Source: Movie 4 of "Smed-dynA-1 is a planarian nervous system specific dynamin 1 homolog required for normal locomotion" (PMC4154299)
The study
The authors identify the dynamin genes of the freshwater planarian Schmidtea mediterranea, map where they are expressed, knock them down by RNAi, and examine survival, regeneration and behaviour.

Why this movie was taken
It belongs to a set of four locomotion recordings: one control(RNAi) worm, two of Smed-dynA-1(RNAi) worms, and one wild-type worm treated locally with mianserin, a serotonin antagonist, for comparison. File order points to the mianserin worm, but no label in the frames confirms it; a Smed-dynA-1(RNAi) worm cannot be fully excluded. One worm moves freely in a petri dish, filmed through a stereo microscope. Single greyscale panel; no fluorescent marker is mentioned, and the worm appears pale on a dark background. Acquired at 5 frames per second; the clock at top left, taken to be in seconds, runs from 0.0 to 25.6. Scale bar 1 mm.

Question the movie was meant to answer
How does the worm move across the dish, and do its body shape and outline change as it travels?

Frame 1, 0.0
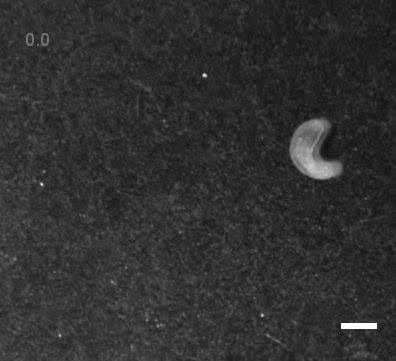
A planarian is a flatworm with no skeleton, so its shape is set by the body-wall muscle, layers of circular, longitudinal and diagonal fibres pulling against soft tissue. It has two ways of travelling. Normally it glides: multiciliated cells of the ventral epidermis beat in a film of secreted mucus, carrying the body forward smoothly with an almost constant outline, while muscle mainly steers. In other work the muscles take over in two settings: peristalsis or inching when ciliary beating fails, and scrunching, a noxious-stimulus escape gait that does not depend on cilia (PMC6894859). Serotonin is reported to be needed for ciliary locomotion (reviewed in PMC4446096, where a partial block of its synthesis left gliding intact), so a serotonin antagonist such as mianserin could shift the balance toward muscle. Losing dynamin, which pinches off endocytic vesicles, could affect cilia, secretion or synapses. The outline during travel is therefore the readout for this worm, whose treatment is probable rather than confirmed.

Here the worm is bent into a tight C, roughly 2.4 mm along its midline, broad through the middle with both ends blunt. The longitudinal muscle on the concave flank is presumably shortened more than on the convex one, so this is an active bend, perhaps a turn or a response to handling or drug. Head and tail cannot be told apart securely, and one frame cannot show whether it is moving.

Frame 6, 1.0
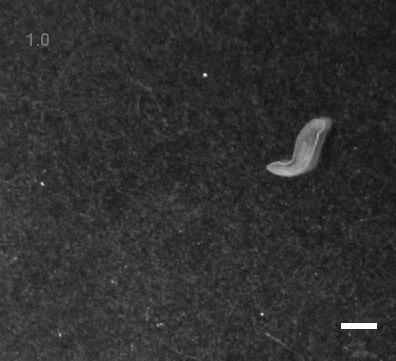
The worm is thrashing in place: body-wall muscle swings one half of the body while the opposite end stays almost where it was. For the first 0.2 s the C-bend hardly changes. The free half then straightens and curls to the other side, carrying its tip about 2 mm by clock 1.0, mostly between 0.2 and 0.8 s. The far half keeps a weak version of the original curve, so the body is now S-shaped.

This supports the earlier reading of an active bend. Longitudinal fibres on the formerly convex flank have probably shortened as their opponents relaxed, but only in the moving half, implying regional motor control. The moving tip goes from blunt to narrow, perhaps through twisting or circular-muscle squeeze. Length stays near 2.4–2.6 mm, so this is lateral bending, not an inching stroke. Ciliary gliding would not reverse a bend like this, although cilia may still be beating. Neither the treatment nor the head end can be read from it.

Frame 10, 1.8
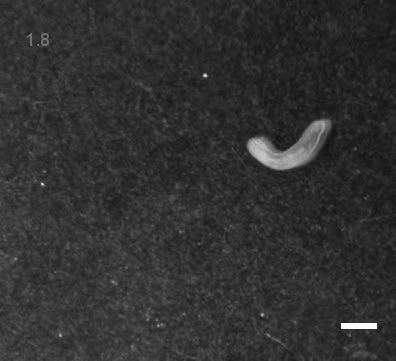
The worm is still moving by body-wall muscle without travelling. The anchored end holds its place, perhaps by mucus or adhesive secretion, while the free half carries its tip about 0.9 mm further in the direction of the earlier swing. From clock 1.0 to 1.4 the free half hooks up tightly, with a sharp crease on its concave flank, where longitudinal fibres are probably contracting. The bend then spreads and opens into a smooth, wide U by 1.8, as if that contraction eases or is shared along more of the body. The S-shape has become a single curve.

The narrow tip becomes broad and blunt within about 0.4 s. This fits the half rolling about its axis, perhaps through diagonal fibres, or release of a circular-muscle squeeze; the view from above cannot separate these.

Between 1.4 and 1.8 the body also lengthens, from about 2.4 to 2.9 mm, and its middle narrows slightly. Circular fibres are probably beginning to stretch the worm away from its anchor, although less foreshortening of the unrolling half may add to the figure. The anchored end does not step, so there is neither gliding nor a complete inching cycle. Cilia may be beating, but they produce no net travel here.

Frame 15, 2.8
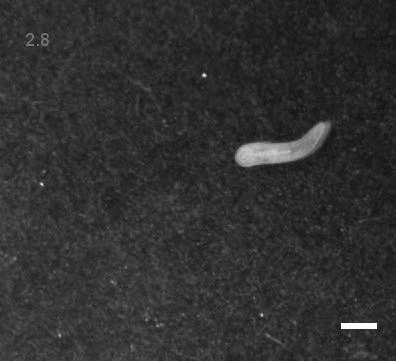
The worm stretches out from the same anchored end, then begins to shorten as it unbends. Its body lengthens from about 2.9 to 3.2 mm by clock 2.4, while the free half opens the U and its tip moves on slowly. This is an extension over a planted end, probably a circular-muscle squeeze with longitudinal fibres on the concave flank relaxing, rather than another thrash.

From 2.4 to 2.8 the length falls back to about 2.9 mm, the free end grows broader and blunter and its tip stops advancing, while the body becomes nearly straight with a curve only near the anchored tip. Longitudinal fibres have therefore probably begun to contract, starting in the free half. A pale lengthwise line that ran near the concave edge of the free half now lies closer to its centre, which supports the idea that this half had been twisted and is rolling back flat.

The anchored end neither releases nor advances, so the worm is still not gliding. But lengthening followed by shortening, with one end held, is how an inching stroke would start.

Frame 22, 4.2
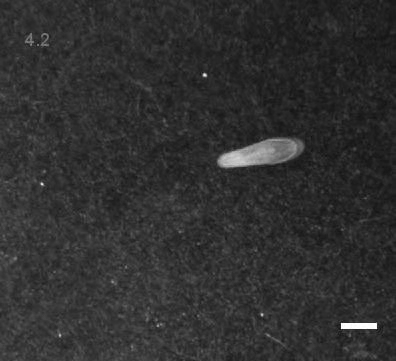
The worm now releases its anchored end and travels, apparently by muscle: it pulls up its rear, then extends its front. The formerly anchored tip begins to straighten by clock 3.0 and is drawn in fastest between about 3.2 and 3.6. The body shortens from about 2.8 to 2.3 mm and widens, as expected if longitudinal fibres contract along much of its length. From 3.8 to 4.2 the leading end narrows and pushes forward about 0.3 mm while the rear stays broad. Circular fibres there probably squeeze nearly incompressible tissue into a longer shape.

The trailing tip turns from narrow to broad, with a thin, dimmer margin, so it has probably also untwisted and flattened.

Together with the stretch that ended at 2.4, this pull makes up one inching cycle, and the extension starting at 3.8 opens the next; the leading end is provisionally the head. Cilia may contribute, but steady gliding would not need this change in outline. A single cycle cannot distinguish mianserin from dynamin loss.

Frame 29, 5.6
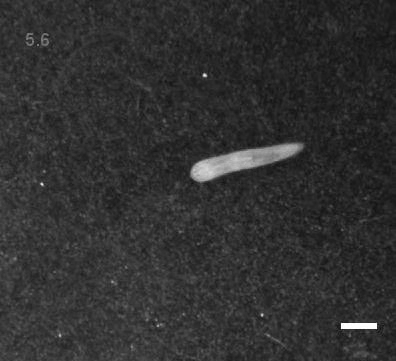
The worm lengthens forward from a planted rear: body-wall muscle carries the leading tip about 0.8 mm while the rear tip slips back by only about 0.1 mm. Extension continues until about clock 5.2 and then stops, with the front bending to one side, probably through stronger longitudinal contraction on that flank. The body stretches from about 2.4 to 3.4 mm.

Narrowing, first seen at the front, reaches the rear between 4.6 and 5.2. Circular fibres are probably contracting in a front-to-back sequence, although a sideways roll could also hide the flattened rear margin. From 5.2 to 5.6 the front swells into a blunt end while the rear stays tapered, reversing the earlier outline. Longitudinal fibres there are probably shortening, perhaps pressing the front down as a new anchor; the rear tip starting forward by 5.6 fits this.

This interval is therefore mainly the extension phase of the second stroke, ending as the next pull begins. Cilia may assist, but steady gliding would not stretch the body this much.

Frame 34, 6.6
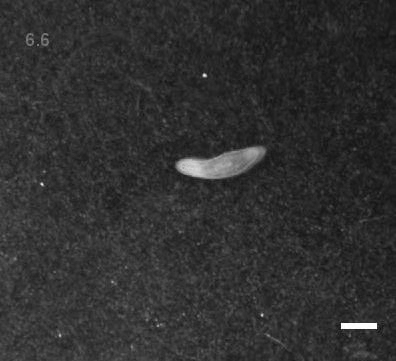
The worm completes the inching cycle: with its front planted, longitudinal muscle draws up the rear. The leading end barely moves until about clock 6.0, supporting the anchor proposed at 5.6, while the rear tip advances about 0.6 mm and the body shortens from about 3.3 to 2.6 mm, broadening through its middle. Faint dark specks near the leading tip could be eyespots, which would strengthen its identification as the head.

From 6.0 to 6.6 the front releases and advances about 0.4 mm while the rear, gradually slowing, comes forward by the same amount. Length is then nearly constant, as in gliding, but the outline is not: the front narrows and the trunk stays broad. Circular fibres in front have probably begun the next extension while longitudinal fibres behind finish shortening; cilia could still contribute. A notch forms behind the front as it bends opposite to its curve at 5.6, probably through one-sided longitudinal contraction. The repeat of muscular strokes fits impaired ciliary drive, but also an escape gait that leaves cilia intact, and does not identify the treatment.

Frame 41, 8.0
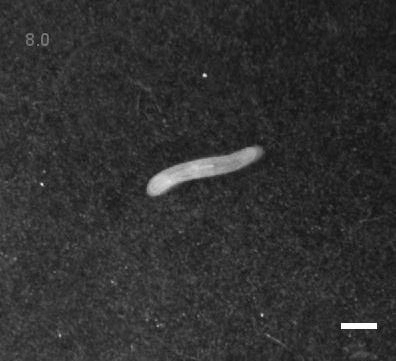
The worm makes another extension stroke, and its body-wall muscle squeezes in sequence from front to back. The front half is slender by clock 7.2 while the rear is still broad and thin-margined; the step between them lies farther back from the leading tip than at 6.6, and by 7.6 most of the body is narrow. Circular fibres probably contract in that order, stretching the worm from about 2.6 to 3.5 mm and carrying its front about 1.1 mm.

The rear tip creeps forward nearly 0.2 mm until 7.2, finishing the previous pull, then slips back about 0.1 mm. That recoil suggests elongation pushing against an imperfect anchor, which ciliary thrust alone would not produce. From 7.6 the front turns and becomes blunt, as it did before planting at 5.6, but it is still advancing.

The body was shortest near 3.8 and again near 6.4, and longest near 2.4, 5.2 and now 8.0, so the inching looks rhythmic, with a cycle of about 2.7 s. A pale mid-body streak is probably the pharynx.

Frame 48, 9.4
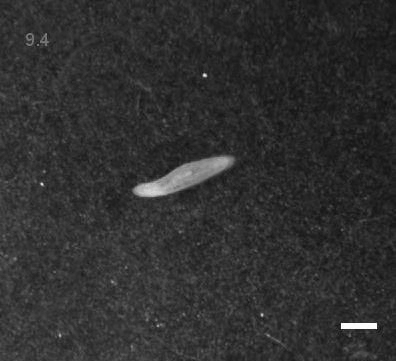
The worm completes another inching cycle and starts a new stroke: longitudinal muscle pulls the rear up to a planted front, then circular muscle probably squeezes the front forward. The leading end, still advancing at 8.0, holds almost still from 8.2 to 8.8 and swells into a broad, blunt tip. Meanwhile the rear tip comes forward about 0.8 mm, mostly after 8.4, and the body shortens from about 3.5 to 2.7 mm. Broadening starts at the front while the rear is still narrow and then involves the trunk, so longitudinal contraction also seems to travel front to back.

From about 9.0 the rear nearly stops as the front narrows and advances about 0.4 mm, restoring length to about 3 mm. The anchors have therefore swapped, perhaps through local mucus or adhesive secretion, or pressure on the dish. The body is shortest near 3.8, 6.4 and 9.0, a regular spacing of 2.6 s. This repeated alternation makes muscle the main driver here, though cilia may still contribute.

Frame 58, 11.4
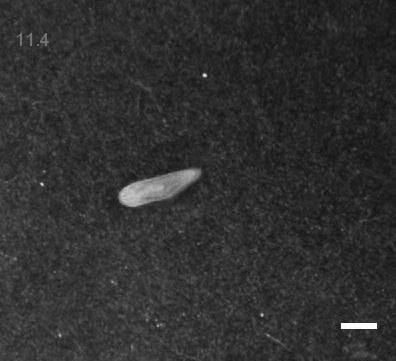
The worm completes the extension phase of this stroke, then makes its strongest rear pull so far. Until clock 10.4, the front lengthens from an almost fixed rear, carrying the body from about 3.0 to 3.5 mm, while trunk narrowing spreads backward, probably through circular muscle. The front tip bends to one side, then swings back into line by 10.8 and rounds into a broad, blunt end. That looks like one-sided longitudinal contraction becoming symmetrical as the front plants.

From 10.8 the leading tip stays put while the rear advances about 1 mm in 0.6 s, shortening the worm to about 2.4 mm. Broadening again moves from front to trunk, leaving the rear tapered, so the longitudinal contraction probably follows the same order. Main pulls begin near 3.0, 5.6, 8.2 and 10.8, an even 2.6 s apart, suggesting a patterned nervous output to muscle. Dark specks in the blunt tip modestly support the head identification. Cilia may contribute, but this start-stop motion is muscular.

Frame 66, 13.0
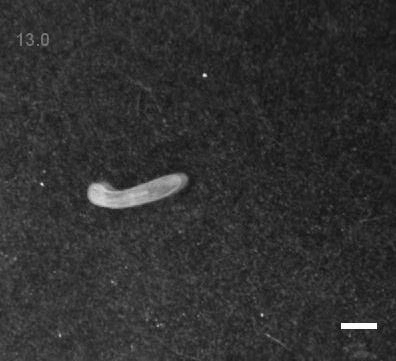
The worm finishes its rear pull and begins a fourth extension, this time adding a marked side-to-side swing of the head. The rear tip comes forward another 0.4 mm, slowing to a stop by about clock 12.2. It changes from tapered to broad and thin-margined, as longitudinal shortening reaches it or the tail unrolls flat. The front is already narrowing and bending to one side by 12.0, so neighbouring regions are in opposite phases of the cycle. Narrowing then spreads back through the trunk, probably by circular contraction, and length rises from about 2.3 to 3 mm over a nearly fixed rear.

Between 12.4 and 12.8 the front swings about half a millimetre, partly forward, then hooks to the opposite side by 13.0. Longitudinal activity has probably switched flanks. The blunt, hooked tip may be curling or lifting off the dish, which this view cannot settle. The swing could be steering or exploration layered on the stroke; it does not identify the treatment.

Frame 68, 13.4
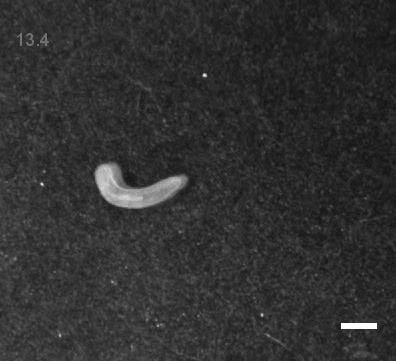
The worm interrupts its fourth stroke to turn: body-wall muscle swings the head sharply to one side while the tail holds its place. The hook seen at 13.0 grows into a broad bend of nearly a right angle. The front tip moves about 0.6 mm sideways, mostly by 13.2, as the bend reaches back into the trunk. Longitudinal fibres on the concave flank are probably contracting progressively farther back while those opposite yield. Midline length stays near 3 mm, so this is redirection rather than extension.

The front end shows a bright and a dimmer lobe at 13.2, then becomes one blunt end with a pale lengthwise line near its concave edge. This favours twisting or partial lifting of the head, perhaps through diagonal fibres. The tail tapers and loses its broad, thin margin, as the narrowing wave or a sideways roll reaches it. This resembles the opening bends around the same anchored end, so turning and inching probably share these muscles. The trigger, and the treatment, remain unknown.

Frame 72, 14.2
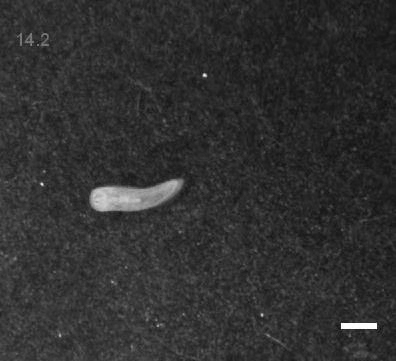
The worm abandons the turn: the head swings back almost into line with the trunk, then seems to plant for another rear pull. The head travels about 1 mm, fastest between clock 13.6 and 14.0, over a nearly fixed tail. Longitudinal fibres on the concave flank probably relax while those opposite shorten. The bend read as redirection at 13.4 therefore looks more like a transient head sweep, perhaps exploratory.

The head also rolls flat. The pale line along its concave edge fades by 14.0, and paired dark specks appear in the blunt tip, which supports twisting at 13.4 and makes eyespots, and hence the head identification, more convincing.

By 14.2 the front and trunk are broad, length has fallen from about 3 to 2.7 mm, and the tail has just crept forward about 0.1 mm. Longitudinal contraction is probably beginning a pull, later than the previous 2.6 s spacing predicts, so the sweep may have delayed the cycle.

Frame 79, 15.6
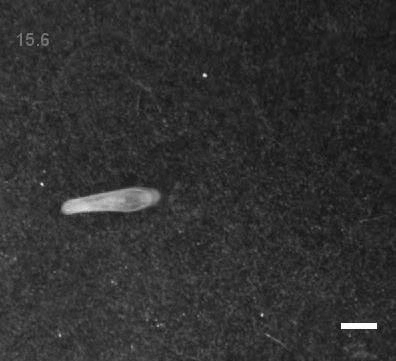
The worm completes its fourth inching cycle with a rear pull, confirming that the head planted at 14.2, and then starts a fifth extension. The head holds until about clock 14.4 while the tail is drawn in and straightened. By 14.8 the tail tip has advanced about 0.4 mm and the body has shortened to roughly 2.35 mm, presumably by longitudinal contraction.

The head begins to narrow and creep forward by 14.6, before the pull is over, so circular fibres in front are probably already squeezing while longitudinal fibres behind still shorten. The widest region shifts from the head to the trunk and then the rear, and the tail turns broad and thin-margined as it stops near 15.4. By 15.6 the slender front has restored length to about 2.8 mm.

The head dips sideways at 15.2 and straightens again, a much smaller bend than the earlier sweep. This pull began about 3.4 s after the last, against 2.6 s before, which supports the idea that the sweep delayed the rhythm without abolishing it.

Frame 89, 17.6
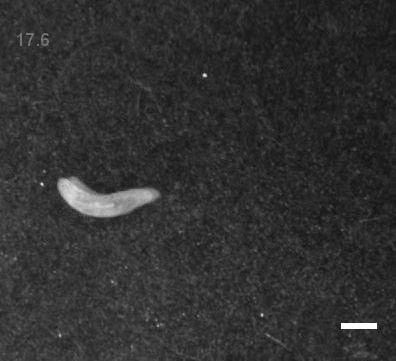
The worm suspends its fifth stroke and sweeps its head to both sides, while the tail stays anchored to within about 0.1 mm. By clock 16.0 the head has bent to one side and drawn back, moving its tip about 0.5 mm, with a notch in its concave margin. The head returns as a thin, pointed blade at 16.2–16.6, then broadens to a blunt end by 17.2. A roll onto its edge and back would explain this, probably through diagonal fibres, although circular squeeze may contribute.

The broad head looks ready to plant at 17.2, but by 17.6 it has swung about 0.6 mm to the opposite side, and the bend extends into the trunk. Longitudinal contraction has probably switched flanks. Its bright and dimmer lobes recall the twisting or lifting at 13.2.

Midline length stays near 2.7–3.1 mm, and no rear pull has begun 3.4 s after the last. The tail nevertheless tapers, so part of the narrowing wave may continue. Sweeping again coincides with delayed inching, perhaps because an unplanted head cannot anchor a pull.

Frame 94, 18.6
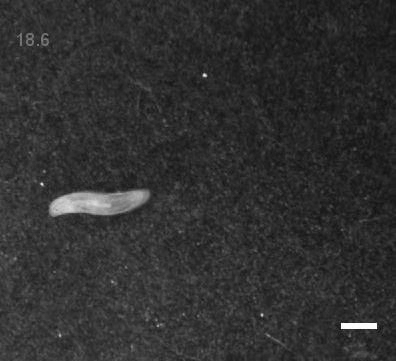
The worm sweeps its head back across and beyond the body axis while longitudinal muscle in its rear half probably draws up the tail. The head tip swings about 0.9 mm, mostly after clock 18.0, so dominant contraction has probably switched flanks again. Its bright and dimmer lobes merge into one broad, blunt end by 18.2, consistent with untwisting or lowering onto the dish. It then narrows and bends to the other side by 18.6, leaving a shallow S.

Meanwhile the tail advances about 0.3 mm, slowing toward the end, and becomes blunter, while the pale mid-body streak, probably the pharynx, barely moves until 18.4. The rear is therefore shortening toward a nearly stationary trunk, which may be gripping the dish. This weakens the suggestion at 17.6 that a pull needs a planted head: a weak pull can proceed during a sweep. Midline length falls only to about 2.8 mm, far short of earlier full pulls, so sweeping still accompanies reduced inching.

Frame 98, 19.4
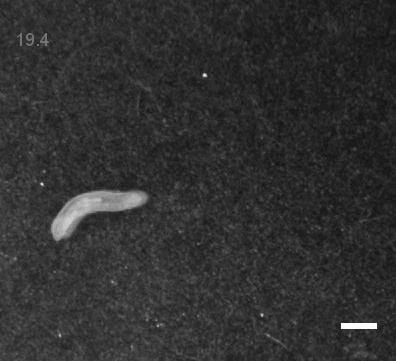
The worm ends the weak rear pull and carries its head sweep farther to the same side, now bending its trunk too. The head tip swings about 0.7 mm, more than half of it in the first 0.2 s. The bend begins as a notch just behind the head and opens into a broad curve by clock 19.4, so longitudinal contraction on the concave flank is probably spreading backward.

The tail stays within about 0.1 mm while the pale mid-body streak, probably the pharynx, moves about 0.3 mm toward the head. The rear half slims and its counter-curve straightens, erasing the S-shape. The trunk that may have gripped at 18.6 has therefore let go, the tail is again the anchor, and the rear is being stretched, perhaps by circular squeeze or the turning front.

A dimmer lobe on the head's concave side appears by 18.8 and narrows to a thin margin by 19.4, again suggesting twisting or partial lifting. The worm reorients with little forward progress, which cannot distinguish the treatments.

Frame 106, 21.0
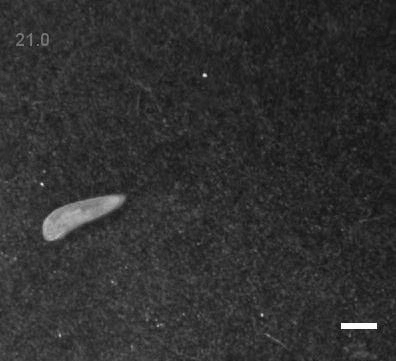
The worm returns to full inching: it extends its head in the new direction, plants it, and then pulls in the tail. Until clock 20.2 the tail stays fixed while the head advances about 0.4 mm and the body reaches roughly 3.4 mm. The rear narrows, probably from circular contraction. The dimmer head margin disappears by 20.0, consistent with untwisting or lowering onto the dish.

The head then swells into a broad, blunt end, and from 20.6 the tail comes forward about 0.6 mm in only 0.4 s. The body shortens to about 2.6 mm and the bend largely straightens, as expected from strong longitudinal contraction behind a planted head.

This pull begins about 3 s after the weak one, so the inching rhythm probably persisted through the sweeps with one feeble stroke. The body axis is left turned about 15° from where it lay at 15.6, toward the head's new direction, so the sweep also steered the worm modestly. Cilia may still contribute, and the treatment remains unresolved.

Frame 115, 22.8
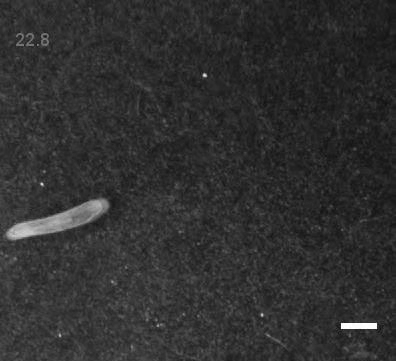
The worm finishes its rear pull and starts another extension, handing the anchor from head to tail. The tail advances about 0.5 mm by clock 21.6 and then holds, so longitudinal muscle has probably completed its contraction, with the body shortened to about 2.3–2.4 mm. As it stops, the tail changes from tapered to broad with a thin, dimmer margin, as in earlier cycles, fitting local shortening or flattening.

The head is already narrowing and creeping forward by 21.6, before extension dominates. It then advances about 0.8 mm by 22.8 while the narrow zone spreads into the trunk, restoring length to about 3 mm. Circular muscle is probably squeezing tissue forward from a fixed rear, front first.

The head bends to one side by 21.6, swings the other way by 22.0–22.2, then turns partly back. Unlike the larger sweeps, this does not interrupt extension. The body axis now lies only about 10° from its direction at 15.6, so the steering described at 21.0 was partly transient.

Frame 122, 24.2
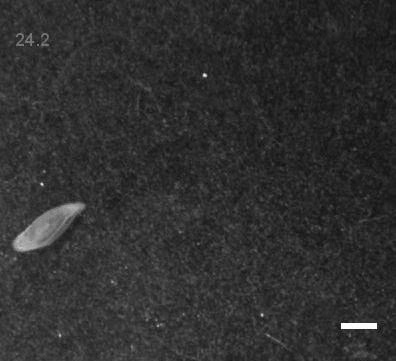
The worm steers its head sideways, then completes another inching pull along the new heading. By clock 23.2 the head has swung about 0.5 mm while the tail stays anchored, slipping back less than 0.1 mm. Longitudinal fibres on the inner flank of the bend probably contract ahead of their opponents. By 23.6 the head has swollen into a broad, blunt end, slightly retracted, and it then holds nearly still while the tail advances about 0.7 mm, mostly after 23.8. The body shortens from about 3.3 to 2.3 mm as the widest region moves from head to trunk, again consistent with a backward-travelling longitudinal contraction.

By 24.2 the head is already narrowing and creeping forward, although the tail is still tapered and moving. This pull starts a little over 3 s after the last, so the rhythm survives this modest bend. The body axis now lies about 25° from its direction at 15.6, so the steering called partly transient at 22.8 has been renewed to the same side.

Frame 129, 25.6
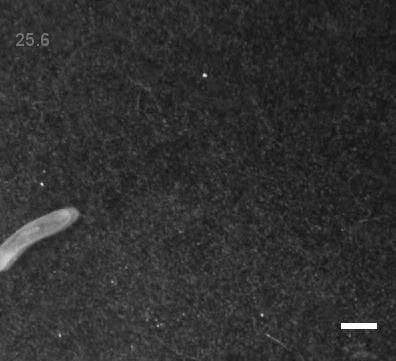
The worm finishes its rear pull and starts one more extension, again handing the anchor from head to tail. The tail advances about 0.4 mm by clock 24.6 and stops, turning from tapered to broad and thin-margined as in earlier cycles. The front has already narrowed and stretched out, probably by circular squeeze, and by 24.6 its tip has reached the edge of the field and left view.

From 24.8 to 25.6 the tail slips back nearly 0.2 mm while the pale streak, probably the pharynx, moves about 0.2 mm forward. The rear is therefore being stretched as it slims, and the slip resembles the recoil at 8.0, with elongation pushing on an imperfect anchor. The visible front first bends toward the old heading, then by 25.2 swings to the side of the recent turn, presumably as longitudinal contraction switches flanks.

To the end, travel comes from repeated muscular strokes with large outline changes. That fits weakened ciliary drive, as mianserin might cause, but it would also fit scrunching, the escape gait that needs no ciliary failure (PMC6894859). Ciliary beating was not seen and the treatment remains unconfirmed.

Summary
A planarian has no skeleton, so opposing body-wall muscles act on soft, nearly incompressible tissue. This worm first bends around one anchored end (clock 0–1.4), swinging its free half from a C through an S to a tight hook. It then stretches from about 2.4 to 3.2 mm over that anchor by 2.4, shortens, and at 3.0 releases the rear and starts to inch. Circular fibres probably squeeze from front to back, pushing the head forward over a planted tail. The head then plants and broadens, and longitudinal fibres draw up the tail. Body length cycles between about 2.3 and 3.5 mm, with pulls starting near 3.0, 5.6, 8.2, 10.8, 14.2, 17.6 (weak), 20.6 and 23.6. Head sweeps interrupt this at 13.0–14.2 and 15.6–19.4; later bends steer the worm modestly until its head leaves the field at 24.6. The tail travels about 6.5 mm from 5.6 to 25.6, roughly 0.3 mm/s. Muscle fibres, nerves and cilia were not seen directly, so their roles are inferred from body shape.

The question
The movie answers the question clearly at the level of the whole animal: this worm inches, and its shape changes throughout travel. At 5.6 it is long, with a blunt front and tapered tail; by 13.0 it is shorter, hooked at the head and broad-tailed. The 18.6 frame shows an S-bend during a weak pull, and 25.6 shows renewed stretching. The alternating anchors are clearest across 8.0–11.4, when the head holds while the tail advances, then the reverse. In the paper's control recording, by contrast, the worm soon glides smoothly at about 1 mm/s with little change of length. The cause is not answered. Mianserin is likely from the file order, and weakened ciliary drive would fit, but no cilia or treatment label appears, so neither dynamin loss nor an escape response with working cilia can be excluded.

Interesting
First, which muscular gait is this? In other work on S. mediterranea, peristalsis after ciliary failure runs at about 0.26 cycles/s with 23% length change and equal phases, while scrunching after amputation runs at about 0.40 cycles/s with 44% change and 62% of the time spent elongating (PMC6894859). This worm cycles at about 0.37 per second with roughly 25–35% length change, spending about 55% of full cycles elongating. Its frequency is closer to scrunching and its other values lie between, so muscle-driven travel alone does not prove that ciliary drive failed. Imaging ventral cilia in treated worms would decide.

Second, the inching rhythm slows around head sweeps: pulls are 2.6 s apart before them and about 2.9–3.4 s afterwards. Sweeping may compete with the stroke generator, though fatigue or drug spread could also slow it. Confidence is moderate, from eight pulls. Timing many cycles with and without sweeps, in worms with and without heads, would test this.

Third, the head starts narrowing before the tail finishes its pull (14.6, 21.6), so the two phases overlap, suggesting a coordinated wave travelling backward. The tail also slips back 0.1–0.2 mm during extension (4.4–5.2, 7.2–8.0, 24.8–25.6), suggesting a limited anchor. I am fairly confident of both movements, less so of neural control or of what holds the tail. Cutting the ventral nerve cords, and traction measurements on substrates of different stickiness, would help.

